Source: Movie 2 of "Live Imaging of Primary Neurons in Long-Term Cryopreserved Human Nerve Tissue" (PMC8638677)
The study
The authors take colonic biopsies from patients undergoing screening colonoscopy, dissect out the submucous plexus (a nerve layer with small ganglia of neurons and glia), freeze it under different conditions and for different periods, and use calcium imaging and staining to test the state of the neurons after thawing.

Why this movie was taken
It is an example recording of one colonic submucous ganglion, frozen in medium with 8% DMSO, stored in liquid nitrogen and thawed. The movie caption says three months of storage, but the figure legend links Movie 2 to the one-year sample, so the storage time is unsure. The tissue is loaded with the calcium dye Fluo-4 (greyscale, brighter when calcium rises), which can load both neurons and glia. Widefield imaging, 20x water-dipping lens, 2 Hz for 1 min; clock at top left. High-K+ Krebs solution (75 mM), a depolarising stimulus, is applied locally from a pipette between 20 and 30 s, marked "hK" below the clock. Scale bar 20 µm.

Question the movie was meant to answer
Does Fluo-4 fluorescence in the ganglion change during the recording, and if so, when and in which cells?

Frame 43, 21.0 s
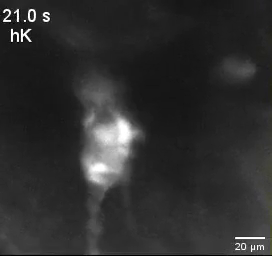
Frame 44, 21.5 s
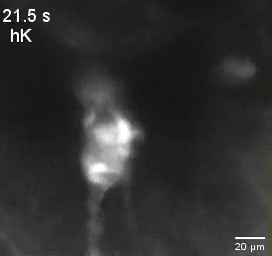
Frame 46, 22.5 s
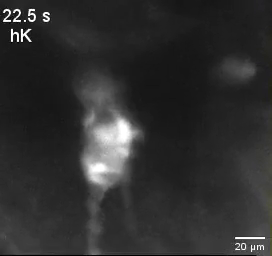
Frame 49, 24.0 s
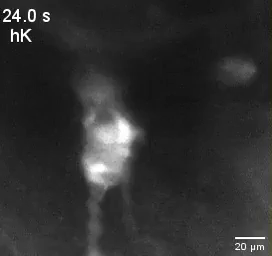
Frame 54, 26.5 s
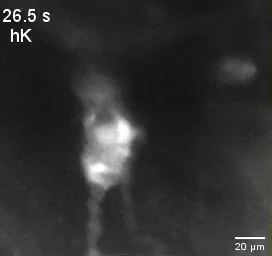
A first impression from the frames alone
A flank hotspot gains most calcium signal and is the last to recover. In the frames this area rises with the rest at 21.0 s and reaches about 25% above rest, while the middle cell bodies reach about 8%. It still holds about 18% at 36.5 s, 13% at 46.0 s and 6% at 59.5 s, when most of the ganglion is within 1 to 2% of rest. It therefore loses a smaller share of its gain than its neighbours, so a larger start alone does not explain the lag. Inference: it may be a thin compartment with a high surface-to-volume ratio (process or dendrite stump), a glial cell that releases stored calcium, or a freeze-injured domain with weak extrusion. Part of the residue could also be a lasting shift of focus, because the outline of this flank looks lumpier after the stimulus than before it.

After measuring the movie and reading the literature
Strongest-responding spot is already plotted by the authors
One small spot on the edge of a thawed human gut ganglion brightens most when depolarised and settles slowly, but the authors already plotted this spot as an example neuron, and how unusual its slow recovery is depends on how fading of the dye is handled.

The test this claim most needs, a calcium-insensitive or z-resolved control, cannot be run on this movie. The substitute I could run, correcting for bleaching, weakens it. Without correction only 1 of 83 responding blocks keeps as large a share of its gain as the flank spot at 46 s; with two plausible corrections it is 7 of 90 or 11 of 92, and by the end 17 of 90 or 50 of 92. 'Last to recover' therefore is not secure.

What is secure is the gain. A spot about 5 um wide, just below the brightest cell, brightens by a mean 25% during high-K+. None of the 83 other responding blocks matches it in grey levels or percentage, and neither correction changes that. It also keeps more than the median share at 46 s however bleaching is treated: 0.57 against 0.14, 0.70 against 0.28, or 0.67 against 0.45. So a slowish return is likely, in one spot of one ganglion.

Other controls are mixed. Apparent compression refresh frames alone still show the lag, and the bottom margin, with a similar relative gain, recovers much faster. A model of surrounding motion and blur leaves an excess. Yet the tip close above the spot stays altered to the end and its centroid moves, so local deformation or focus change happened here and may feed the residue.

The source paper already shows the spot. The green box in Figure 6C falls on it, by landmark scaling, and its trace is plotted as a neuron with the largest gain. That trace peaks at 10-14% and half-falls by about 38 s, against about 47 s in the movie ROI. The blue trace keeps a similar share at 35-46 s. These are readings by eye.

Movie 1 does not repeat the link between gain and slow recovery across 159 blocks, although the authors' three-trace plot of it does show the largest responder staying highest until near the end.

Cause is untested. The rise is simultaneous with neurons within one 0.5 s frame, which speaks against delayed glia. A thin process should clear calcium faster, by general knowledge. Freeze injury lacks a fresh-tissue movie; one fresh trace in Figure 6A also stays raised. I withdraw my earlier suggestion that low static fluorescence explains the gain, since absolute gain is also the highest.

I judge this an ordinary neuronal high-K+ response, already plotted without comment on its kinetics, with a lag of uncertain size (about 60%).

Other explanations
1. Process or dendrite stump. For: small, marginal, largest gain. Against: high surface-to-volume predicts faster clearance (general knowledge); trunks respond later (21.25-21.4 s) and less (16%). About 15%; no structural stain of this ganglion found in the figures opened.
2. Glial store release. For: slow downstroke. Against: onset with the neurons, while enteric glia are delayed. At 2 Hz a short delay would be missed. About 5%.
3. Freeze-injured domain with weak extrusion. For: share kept above median. Against: no fresh movie; one of two fresh traces in Fig. 6A also stays raised. About 10%, untestable here.
4. Local focus/motion as the main source. For: changed tip, lumpier flank, edge about 1 px out after 20 s and back by 57 s (mixes brightness and motion). Against: onset locked to the pulse, published trace agrees on gain. About 7%; likely a contributor to the residue.
5. Compression/display alone. For: steps at frames 93 and 115; movie amplitude about twice the plot. Against: refresh frames keep the lag. About 3%.

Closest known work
Nearest: PMC8638677, the source (opened): same spot, same recording, plotted as a neuron with the largest gain and slow return. Left as new: only the remark that its retained share exceeds the ganglion median, which is not robust in rank.
PMC3801083 (opened): enteric neurons rise fast and decay (bi)exponentially to high K+, glia delayed; same stimulus class, unfrozen tissue and cultures.
PMC5565316 (opened): fresh human duodenal submucous neurons, Fluo-4, 75 mM K+ for 10 s; peaks about 3-4%; passages read do not treat decay.
PMC9795003 (opened): compartment differences in hippocampal neurons, but dendrites faster and smaller, unlike this spot.
PMC10291272 (found, not opened): cryopreserved enteric neurospheres.

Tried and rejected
Went against the finding: bleach corrections (up to 50 of 92 blocks match it at the end); published blue trace; Movie 1 blocks; deforming tip. Went against my reading: surround model excess and top absolute gain, fast bottom margin, Fig. 6B largest-gain ROI holding highest. Dilution explanation rejected. Exponential taus in the near-saturated cells were meaningless (negative or unbounded) and not used. Background subtraction left the lag (0.60 at 46 s). Could not be run: ratiometric or reference dye, z-stack, cell staining of this ganglion, raw intensity data, fresh-tissue movie.

